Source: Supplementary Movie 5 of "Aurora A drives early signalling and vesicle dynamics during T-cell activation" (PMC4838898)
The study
The authors block the kinase Aurora A with a drug (MLN8237) or delete its gene in human or mouse T cells, and test what this does to microtubules, vesicles and signalling when the T-cell receptor is stimulated.

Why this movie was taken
It is the control for a matching movie of Aurora A-deficient cells. A mouse CD4+ T cell expressing EB3-GFP, a protein that binds the growing plus ends of microtubules, was settled on glass coated with stimulatory anti-CD3/CD28 antibodies. The caption gives the genotype as Aurka(lox/lox); RERT(ert/ert) and calls the cells control. It was filmed by TIRF (150 nm depth, so only the part of the cell next to the glass), one image every 300 ms for about 2 min, played at 30 fps. Main view: Imaris software display, with detected EB3-GFP fluorescence as green solid objects and their computed tracks as lines coloured by time (violet early, red late). The inset at top right appears to be the EB3-GFP fluorescence itself. Clock printed; scale bar 2 µm.

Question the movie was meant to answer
Where do EB3-GFP-marked tips appear at the stimulated surface of a control T cell, how many are there, and in which directions and how fast do they move over time?

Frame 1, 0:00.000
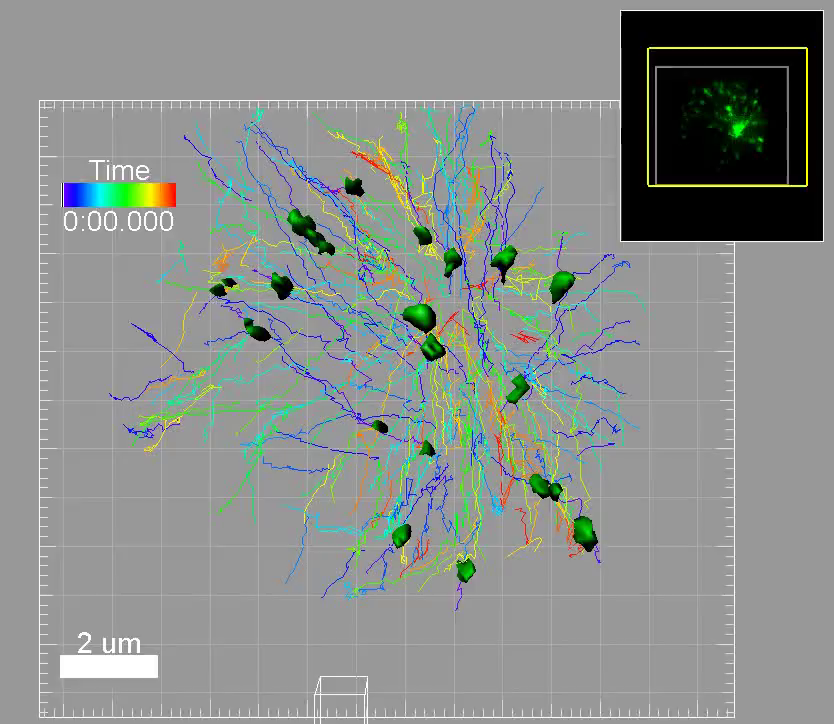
This CD4+ T cell has spread on anti-CD3/CD28-coated glass, which stands in for an antigen-presenting cell, so the contact resembles an immune synapse. In T cells generally, receptor signalling draws the centrosome toward the contact, and microtubules radiating from it provide tracks for vesicles, including those carrying signalling proteins. EB3 binds the GTP-tubulin-rich cap of a growing plus end and falls off when growth stops, so each EB3-GFP comet reports a microtubule elongating within about 150 nm of the glass; shrinking or deeper microtubules go unseen. With Aurora A presumably intact, this cell sets the baseline for how many ends grow here, where they go and how fast.

Growing ends already populate the contact as recording begins: about 20 detected objects lie from its centre nearly to its margin. The raw EB3-GFP shows more puncta than that, so the detected number is probably an undercount. One bright focus amid these puncta is probably the centrosomal region, where many new ends crowd together. The tracks drawn here cover the full two minutes and converge centrally over a field roughly 10–11 µm across, suggesting a radial array; a single frame cannot yet show direction or speed.

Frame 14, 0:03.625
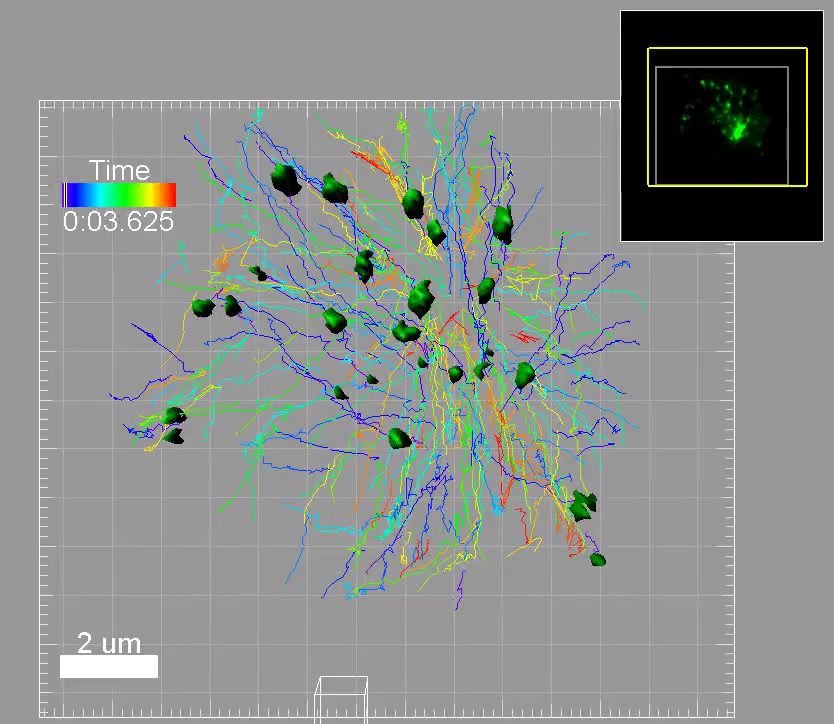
Microtubules are growing outward from the middle of the contact toward its edge, the direction expected if minus ends are anchored near the centrosome and plus ends explore the periphery. Several EB3-GFP-marked ends advance together along diverging paths, the clearest covering about 0.7–0.95 µm in 3.6 s. That is roughly 0.2–0.26 µm/s, within the range usual for growing plus ends in mammalian cells, and it supports the radial array suggested earlier.

The population also turns over. Near the margin, a few ends fade and disappear, probably because EB3 leaves as growth stops, although tilting out of the TIRF layer would look the same. New objects appear around the centre and midway out, and a pair appears at one far edge, where the microtubules more likely entered the evanescent field or crossed the detection threshold than nucleated. Detected objects rise from about 20 to about 25. The bright central focus persists with few objects on it, so ends starting there are probably undercounted.

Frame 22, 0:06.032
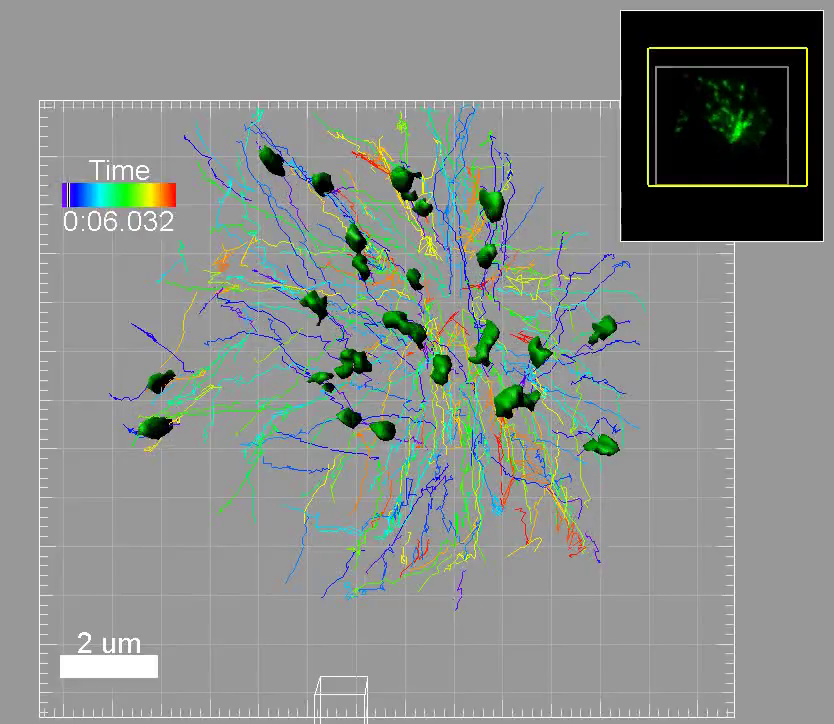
Plus ends keep growing outward at a steady pace. Several ends identified earlier advance another 0.4–0.7 µm in 2.4 s, roughly 0.2–0.3 µm/s, with one near the margin slower. Growth is also renewed toward the opposite side of the contact, where the ends seen at the start have been lost and two newly detected ones now move outward on separate paths, which supports a radial array rather than a one-sided bundle.

Turnover is roughly balanced, with about 25 objects throughout. Several peripheral ends vanish, probably through EB3 loss as growth stops or by leaving the TIRF layer, while others appear around the centre and midway out. A cluster beside the centre probably marks recently started microtubules or ends entering the evanescent field. Some neighbouring objects fuse and split, so part of the apparent gain and loss is only detection.

One sector of the contact now holds almost no detected ends, although a few grew outward there until about 0:03. Coverage at any instant is therefore patchy.

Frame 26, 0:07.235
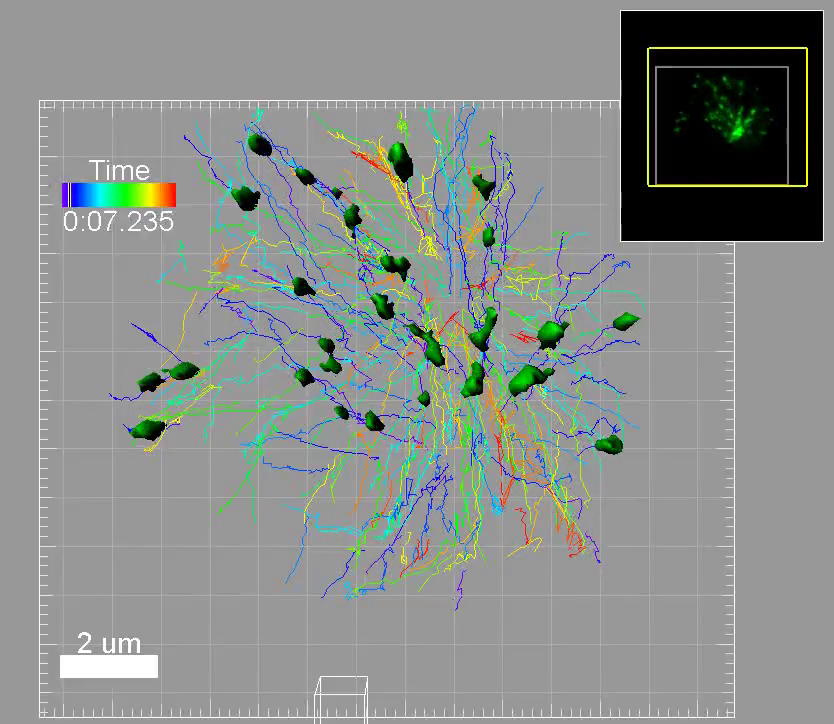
Microtubules keep extending outward, with loss and replacement of growing ends still nearly balanced at about 25 detected objects. Several ends on three sides of the contact advance about 0.4 µm in 1.2 s, or 0.3–0.4 µm/s, while others, including some near the margin, make only 0.1–0.2 µm/s. The faster values slightly exceed earlier ones, but over so short an interval the shifting object outlines make an acceleration unproven.

Several ends travel in file along nearly the same diverging path, so successive microtubules probably share a corridor, perhaps bundled or guided by existing microtubules. One new object persists close to the bright focus, consistent with outgrowth from there, whereas two others first appear near the margin, where microtubules more likely dipped into the TIRF layer.

The empty sector remains without sustained growth, and the raw EB3-GFP is also sparse there, so missed detection alone is unlikely to explain it. Microtubules there may be paused, shrinking or deeper in the cell.

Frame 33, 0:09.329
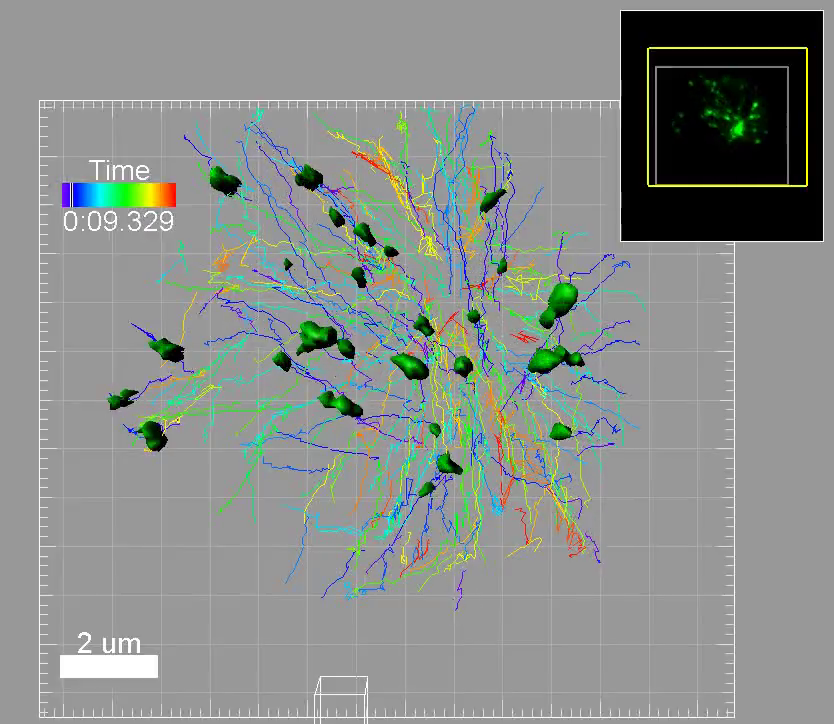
Growing ends have now appeared in the sector that was nearly empty, so its earlier bareness was a pause in growth or detection, not a lasting barrier. One EB3-GFP-marked end appears between the centre and that edge and barely advances; a second joins it just before this frame. Neither yet shows sustained outward growth. Both could be microtubules resuming growth or dipping into the TIRF layer.

Elsewhere the radial outgrowth continues. Followable ends, some near the margin and some nearer the centre, advance about 0.55–0.8 µm in 2.1 s, or 0.26–0.37 µm/s, so there is no clear acceleration. One end at the far margin hardly moves yet keeps its EB3 signal, perhaps growing very slowly against the cell edge or being replaced there by another.

Several peripheral ends shrink over successive images and vanish, and one midway out dwindles while still advancing, fitting gradual EB3 loss or tilting away from the glass. New ends keep the count near 25.

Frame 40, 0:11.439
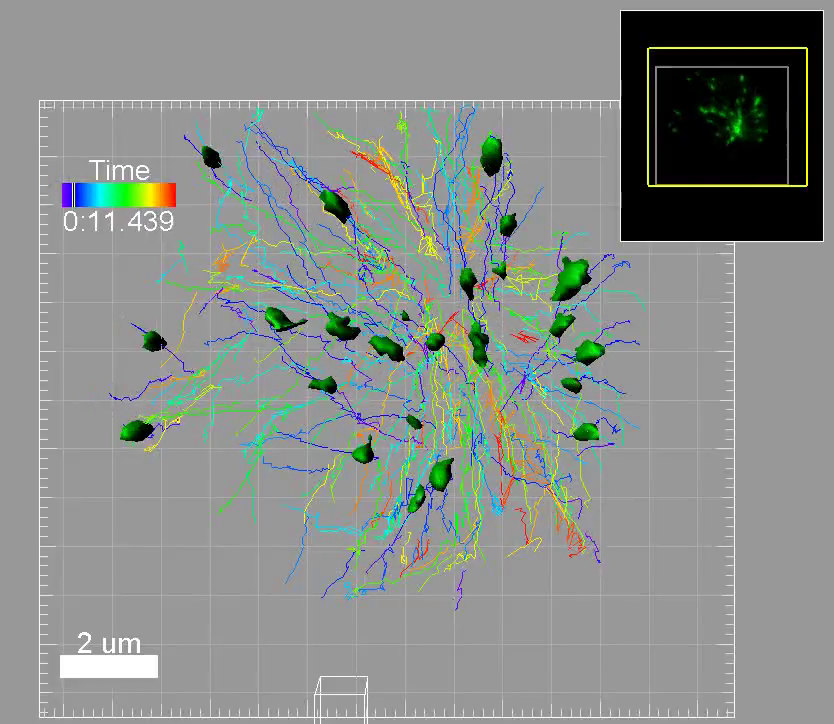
Outward growth continues, while one path that had carried many ends loses most of them. Of the growing ends strung along it midway out, several vanish within 0.6 s, leaving one that advances about 0.8 µm in 2.1 s (0.4 µm/s). Probably several microtubules stopped growing nearly together or tilted out of the TIRF layer, although dim comets near the detection threshold could also drop out this way.

Two ends in file on another side also grow at about 0.4 µm/s, while many others make 0.2–0.3 µm/s. That places the fastest a little above earlier estimates, but the population still shows no shared acceleration.

In the formerly bare sector, the two ends now creep outward at about 0.13 µm/s and a third persists nearby, so slow growth there has become more convincing. Elsewhere, clustered ends fan out on diverging paths, and a new end appears beside the bright focus and moves away, probably recent outgrowth from the centrosomal region. Losses slightly exceed gains, leaving about 24 objects.

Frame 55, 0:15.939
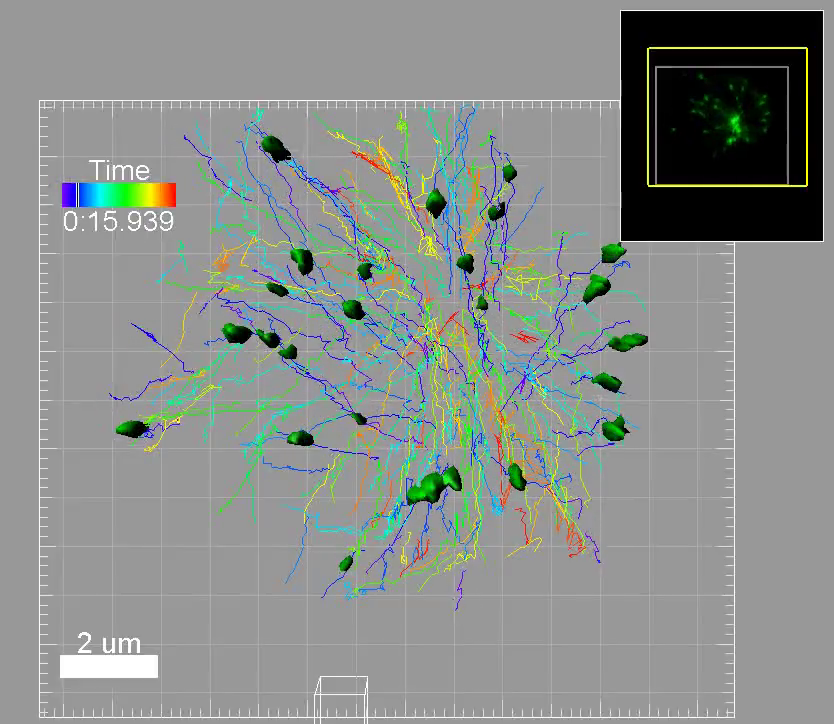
Microtubules keep growing outward while the bright EB3-GFP focus, stationary until about 0:12, begins to move: by this frame it lies roughly 0.8 µm from where it started, toward the middle of the contact. If it marks the centrosomal region, the origin of the array is shifting.

Speed also differs between sides. Followable ends on long, open paths cover about 1.2–2.1 µm in 4.5 s, or 0.27–0.46 µm/s. On the opposite side, five ends abreast advance toward the edge together, mostly at only 0.14–0.22 µm/s. They start nearer their margin, so cortical resistance or inward actin flow, known from other spreading T cells, may be slowing them; neither is visible here.

Several ends disappear at or near the margin. One grows about 0.65 µm, dwindles and vanishes, as expected if growth stops at the cell boundary, although leaving the TIRF layer would look similar. Another edge end still hardly moves. Two ends now follow a fast leader in file, supporting a shared corridor.

In the formerly bare sector, a cluster stays nearly still, while an end that appears farther out creeps onward. The count holds near 24, yet no objects cover the focus, so growth there remains undercounted.

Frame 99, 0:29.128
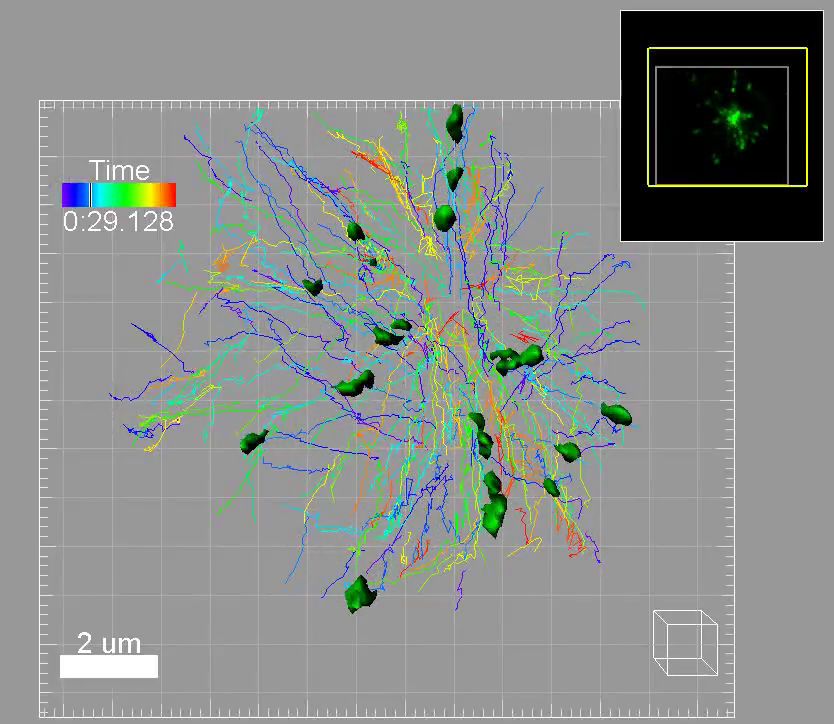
The growing-end population is turning over in bouts while the hub of the array shifts. The bright EB3-GFP focus, nearly 2 µm from the middle of the contact at the start, now lies within about 1 µm of it, some 1.3–1.6 µm from its first position. Ends keep growing away from it on all sides, so the focus behaves as the origin of the array, probably a moving centrosome.

The five slow ends abreast near one margin disappear within about 6 s. A new end then starts midway along that side and, if it is one tip throughout, advances about 2 µm in 7 s (0.26–0.33 µm/s). That side is therefore not inherently slow, and any drag was probably local or temporary.

On the path with three ends now in file, successive comets run outward at up to roughly 0.4 µm/s, strengthening the case for a shared corridor. On another path, ends reach the edge and vanish almost together. The nearly immobile edge end finally dwindles and disappears, fitting EB3 loss after stalled growth, although tilting out of the TIRF layer remains possible.

The formerly bare sector fills with several outward-moving ends, then largely clears. Detected objects fall to about 17, many now nearer the centre, including a file leading away from the focus, probably renewed centrosomal outgrowth.

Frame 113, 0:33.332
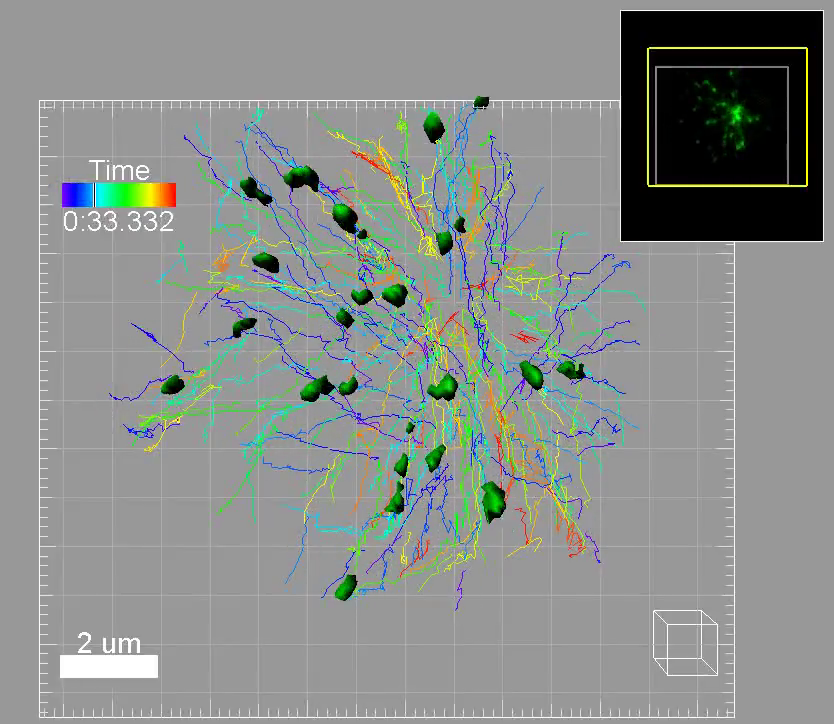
Outgrowth has swung toward one side of the contact, where a fresh set of plus ends now fans out, and detected objects recover from about 17 to about 25. The leading end on one path there covers about 1.5 µm in 4.2 s, slowly at first and then at nearly 0.5 µm/s, while its follower and an end on a neighbouring path make about 0.26 µm/s. Growing ends sharing a corridor can therefore differ in speed.

Elsewhere, ends reach the margin and disappear, while new ones appear near the bright focus and follow the same path, again consistent with centrosomal outgrowth. The file that had led away from the focus collapses to one object, most of it within the last 0.6 s; EB3 loss or departure from the TIRF layer would both fit.

One object appears near the margin and shifts inward by about 0.7 µm, against the radial trend. This may be a microtubule curling back at the edge, but successive detections of different ends could mimic it.

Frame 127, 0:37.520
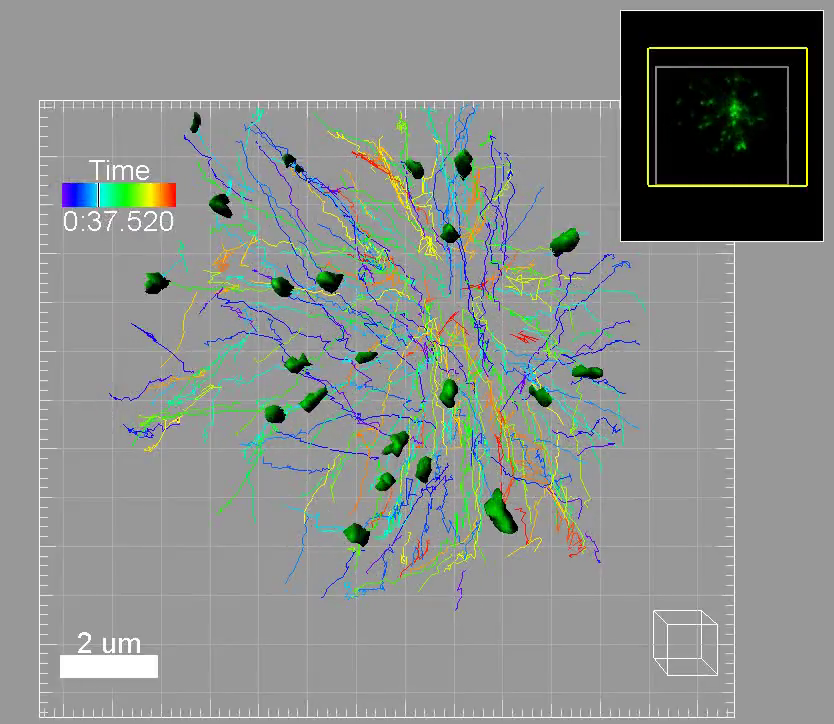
The set of plus ends fanning out on one side is now finishing its run at the margin. One leading end covers about 1.3 µm in the first 2.1 s (0.6 µm/s), then only about 0.6 µm in the next 2.1 s, and its object shrinks as it slows. Another makes about 0.4 µm/s while dwindling, and two more vanish near the edge. Slowing together with EB3 loss fits growth failing at the cell boundary, though tilting out of the TIRF layer could also dim them. Followers farther back still advance at about 0.35 µm/s.

Elsewhere, an end appears to run sideways just inside the margin for about 1.6 µm in 3.6 s. This strengthens the idea that microtubules bend along the edge, although its object fragments, so different ends may have been joined.

One large EB3-GFP object barely moves, so it may be several ends replacing one another or a stalled bundle. A new end starts outward in a sparse sector, but losses exceed gains, leaving about 22 objects.

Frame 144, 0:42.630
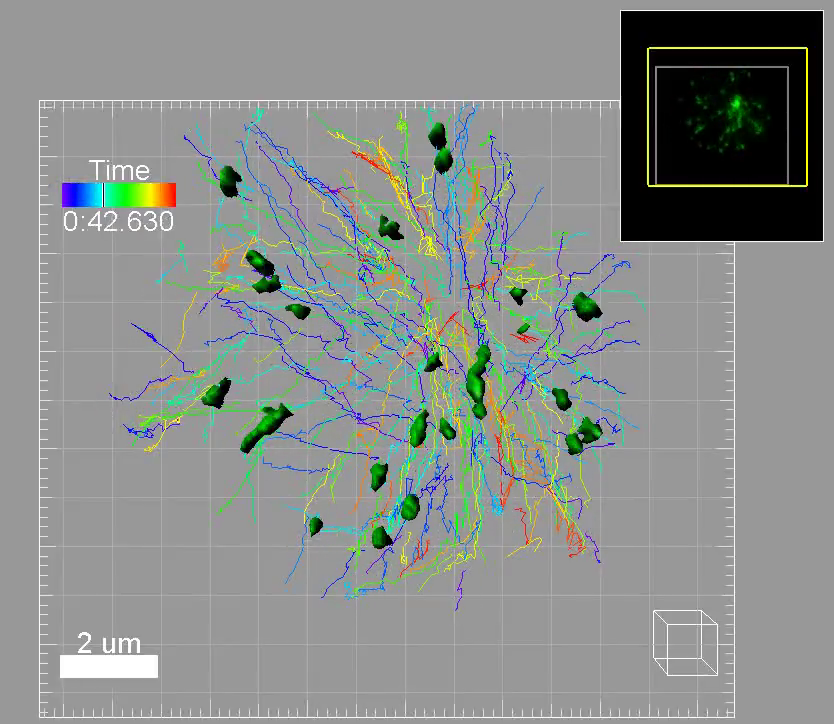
The hub of the array has moved well away from where it began: the bright EB3-GFP focus now lies about 2.7 µm from its first position, having passed the middle of the contact, while the footprint of puncta stays in place. Its path is continuous, so this is unlikely to be a different cluster brightening; probably the centrosome is sliding within the contact.

One set of growing plus ends replaces another. In the first 2.4 s, ends on several sides of the margin vanish, including the large, nearly static object, which shrinks first, fitting EB3 loss though not excluding exit from the TIRF layer. Detected objects dip to just under 20. From about 0:39.9, several new ones appear on one side of the focus, and some join into a chain about 1.5 µm long, probably renewed centrosomal outgrowth with comets too close together to resolve. The count returns to at least 22.

Ends on opposite sides advance at about 0.29 µm/s, one covering 1.5 µm steadily. Elsewhere, one leader nearly stalls, its follower catches up at about 0.25 µm/s, and the front of the pair then resumes outward on a changed heading. Another pair merges into one long object. Corridor sharing therefore does not fix growth rate; crowding or local obstruction could explain the pause, but neither is visible.

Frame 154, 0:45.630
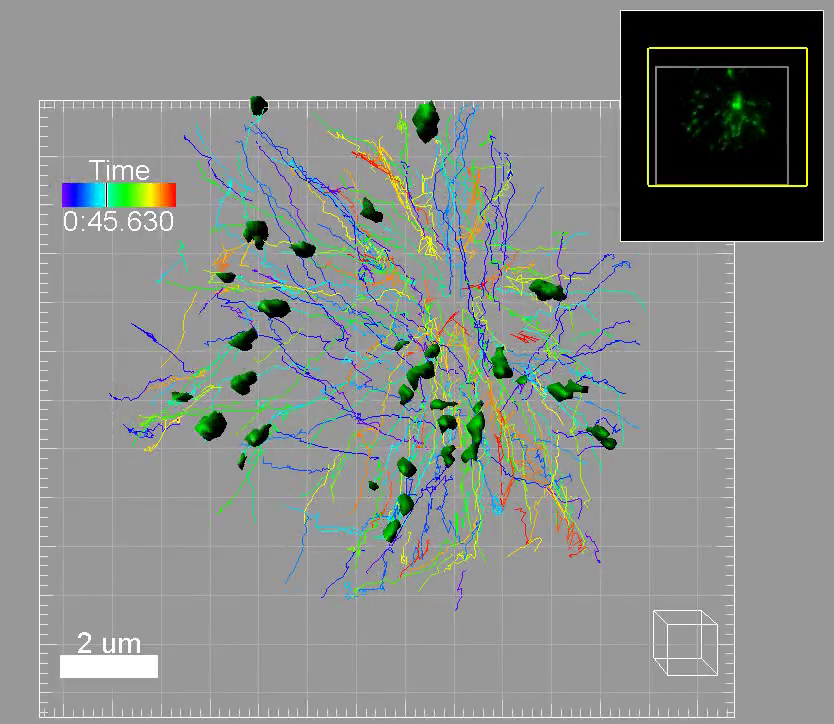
The contact now adds growing plus ends faster than it loses them, and detected objects climb from about 22 to about 30, among the highest counts so far. Most gains lie about 1–2.5 µm from the bright EB3-GFP focus and all on the side facing the middle of the contact, the broad area the focus has left behind. There the chain seen earlier breaks up and re-forms while its front moves outward, and one newcomer advances about 0.85 µm in 2.4 s (0.35 µm/s). This strengthens the case for a bout of centrosomal outgrowth into the larger part of the contact, though microtubules entering the TIRF layer and merged objects separating also raise the count. The focus itself, bright in the raw signal and now almost still, carries no counted object.

Older ends at several margins vanish early on. Near one, an end dwindles in place while another appears farther out, runs about 0.9 µm in 1.5 s (0.6 µm/s), then stops at the boundary. Elsewhere two ends in file merge into one large object that creeps outward at about 0.2 µm/s and brightens in the raw EB3-GFP. Reaching the margin therefore does not immediately strip EB3; several tips probably converge there, or lie closer to the glass.

